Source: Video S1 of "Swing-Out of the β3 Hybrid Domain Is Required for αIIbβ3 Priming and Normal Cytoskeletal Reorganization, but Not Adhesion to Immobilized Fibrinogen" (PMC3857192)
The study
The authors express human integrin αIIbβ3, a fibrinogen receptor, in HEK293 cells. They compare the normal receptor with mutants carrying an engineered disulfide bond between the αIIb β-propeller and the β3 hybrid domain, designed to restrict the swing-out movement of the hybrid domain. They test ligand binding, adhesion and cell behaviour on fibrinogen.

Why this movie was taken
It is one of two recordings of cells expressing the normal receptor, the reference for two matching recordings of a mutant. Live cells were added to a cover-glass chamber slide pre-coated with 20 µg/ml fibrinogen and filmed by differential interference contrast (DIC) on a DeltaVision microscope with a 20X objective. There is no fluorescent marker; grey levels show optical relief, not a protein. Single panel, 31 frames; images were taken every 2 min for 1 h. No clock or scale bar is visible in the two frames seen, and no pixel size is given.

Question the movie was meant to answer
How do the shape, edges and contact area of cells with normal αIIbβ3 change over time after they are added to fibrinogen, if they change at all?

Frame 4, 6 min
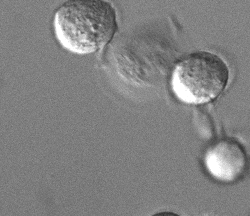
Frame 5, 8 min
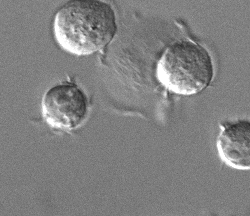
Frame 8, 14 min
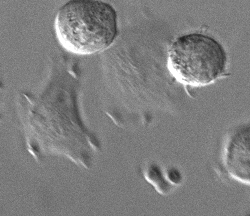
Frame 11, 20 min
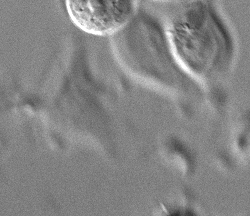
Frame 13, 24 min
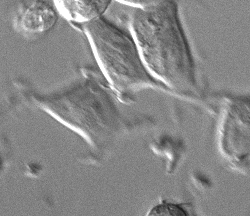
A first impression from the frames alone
Round cells may delay spreading because they rest on a neighbour and not on fibrinogen. Seen: the small round cell lying apart from others flattens between 8 and 10 min. The right-hand round cell abuts or overlaps the flat cell at 6-12 min and makes only fine projections. It shifts away by 14-16 min and then spreads at 16-20 min. The upper sphere touches neighbours in nearly every frame and never spreads. Inference: access to the ligand, blocked by another cell's thin lamella or by cell-cell grip, could set the lag as much as receptor level or cortical tension does. This matters for mutant comparison, because clumping alone could produce round cells.

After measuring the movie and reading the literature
Late-spreading round cells mostly touch neighbours; cause untested
In two short movies of normal cells, 4 of the 6 cells that stayed in contact with a neighbour spread late or not at all, against 1 of 7 cells with a gap, but the numbers are too few to be sure and nothing shows that a neighbour was blocking the fibrinogen.

Two things limit this case: DIC cannot show what lies beneath a cell, and the test that could be run is not significant.

A suspended cell spreads when its integrins find ligand. The first reader proposed that some round cells here wait because they lie on a neighbour. The timing is mostly real. A small lone cell is round at 8 min and flattening at 10 min. The right-hand cell holds 2218-2410 pixels from 6 to 14 min, then reaches 2713 and 3304 at 16 and 18 min. The upper sphere never visibly flattens, though the frame edge cuts it.

Counting the 13 cells that could be followed in the two normal movies, 4 of 6 in persistent contact were late or never spread, against 1 of 7 with a gap at onset. Fisher's p is 0.10, or 0.07 without a cell whose start is poorly seen, and about 0.27 if one ambiguous cell is moved. The grouping was made by eye and afterwards. This is a tendency, in the direction the reader suggested.

Blocking is not demonstrated. The right-hand cell's centre lies 9-27 pixels outside the straight line joining the visible lamella edges, and the cell spreads while still touching. The edge points are hand-placed and a hidden bulge is possible. It is no more out of focus than the lone cell. In Video S2 one cell with a measured gap stays round for three frames, and one flanked by neighbours flattens promptly.

Some evidence favours the reader. One S2 cell sits above focus among neighbours at 8-12 min, drops into focus at 14 min and is spread by 20 min. Another elongates just as a 12-pixel gap opens beside it; I had first counted that cell as evidence against, wrongly.

Clumping does not readily explain the mutant: cells seen alone are already round before joining clumps, and a lone mutant cell keeps near-constant area, but the round cells are alone only for 2-4 min.

The paper reports a shape change at about 15 min and round mutants; nothing read or seen addresses neighbours. Variable start times are known, and a study that counted only isolated cells states that contact speeds spreading. Mitotic cells fail to spread and grip neighbours, an untested alternative.

Seen: timing and a weak association. Untested: cause. Intrinsic variation, cell state and occasional perching together are the likeliest account (about 60%, inferred).

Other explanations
1. Neighbour lamella or perching blocks fibrinogen. For: S2 G (focus drop before spreading), order of events in R and S2 D. Against: R's geometry, S2 C and F. About 25% for R, about 60% for S2 G, low for the upper sphere because only its rim visibly meets the lamella.
2. Cell-cell grip delays spreading without blocking. For: S2 D and E spread only as they part; upper sphere always in contact. Against: R spreads while touching, S2 F spreads while touching; PMC6369430 says touching cells spread more readily. About 20%.
3. Cell state or size (mitotic, dying, low receptor), with contact a consequence. For: upper sphere radius about 31 px and R about 27 px, versus 23 px for the small cell; PMC10104879. Against: R eventually spreads; S2 G was smaller, not larger, in its traced outline (radius 17.6, defocused). No marker. About 35% for the upper sphere.
4. Landing-time error: frames 1-4 are poorly focused, so R's lag could be wrong by some minutes; this affects every lag.
5. Mutant roundness is only clumping. Against: 1 of 1 cells seen alone first in S3 (frames 2-3) and the central cell of S4 (frames 3-5) are round before clumping; the lone lower-left S4 cell stays at 3921-4259 px over sampled frames 9-30. These isolated periods are 2-4 min for the round cells, which is short. About 10%.

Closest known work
Nearest: PMC6369430 (opened by passages). Start time of spreading varies between cells, and only isolated cells were counted because contact engages other adhesion mechanisms. Same: contact is a known confounder. Differs: it says touching cells spread more readily, opposite to the trend here; other cell types.
PMC6310885 (opened by passages): spreading is asynchronous; neighbours not treated in the passages read.
PMC10104879 (opened by passages): mitotic cells do not spread and hold neighbours more firmly; mitotic state not tested here.
PMC2581916 (opened by passages): phases of spreading; nothing on neighbours in the passages read.
PMC3055898 (abstract only): new cadherin contacts suppress Rac1; not tested here.
Left as new: only an unproven tendency, 4 of 6 versus 1 of 7 cells, on fibrinogen with this receptor.

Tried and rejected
My first reading, that S2 A, D and E prove contact costs no delay, is withdrawn: measured gaps are 10-14 px for A to G, and D and E separate from -1 to +12 px as D elongates.
Texture segmentation merged touching cells. Circle fits locked on inner rims for R in frames 4 and 7 and for the upper sphere after frame 10. Outline tracing fails on flat cells (main small frame 7, S2 A and D frame 8). Whole-frame registration gave false jumps. Identity of S2 G between frames 7 and 8 (10 px move) and of main cells across frames 2-4 is assumed. S2 F, H, main far-right and upper sphere are cut by the frame edge.

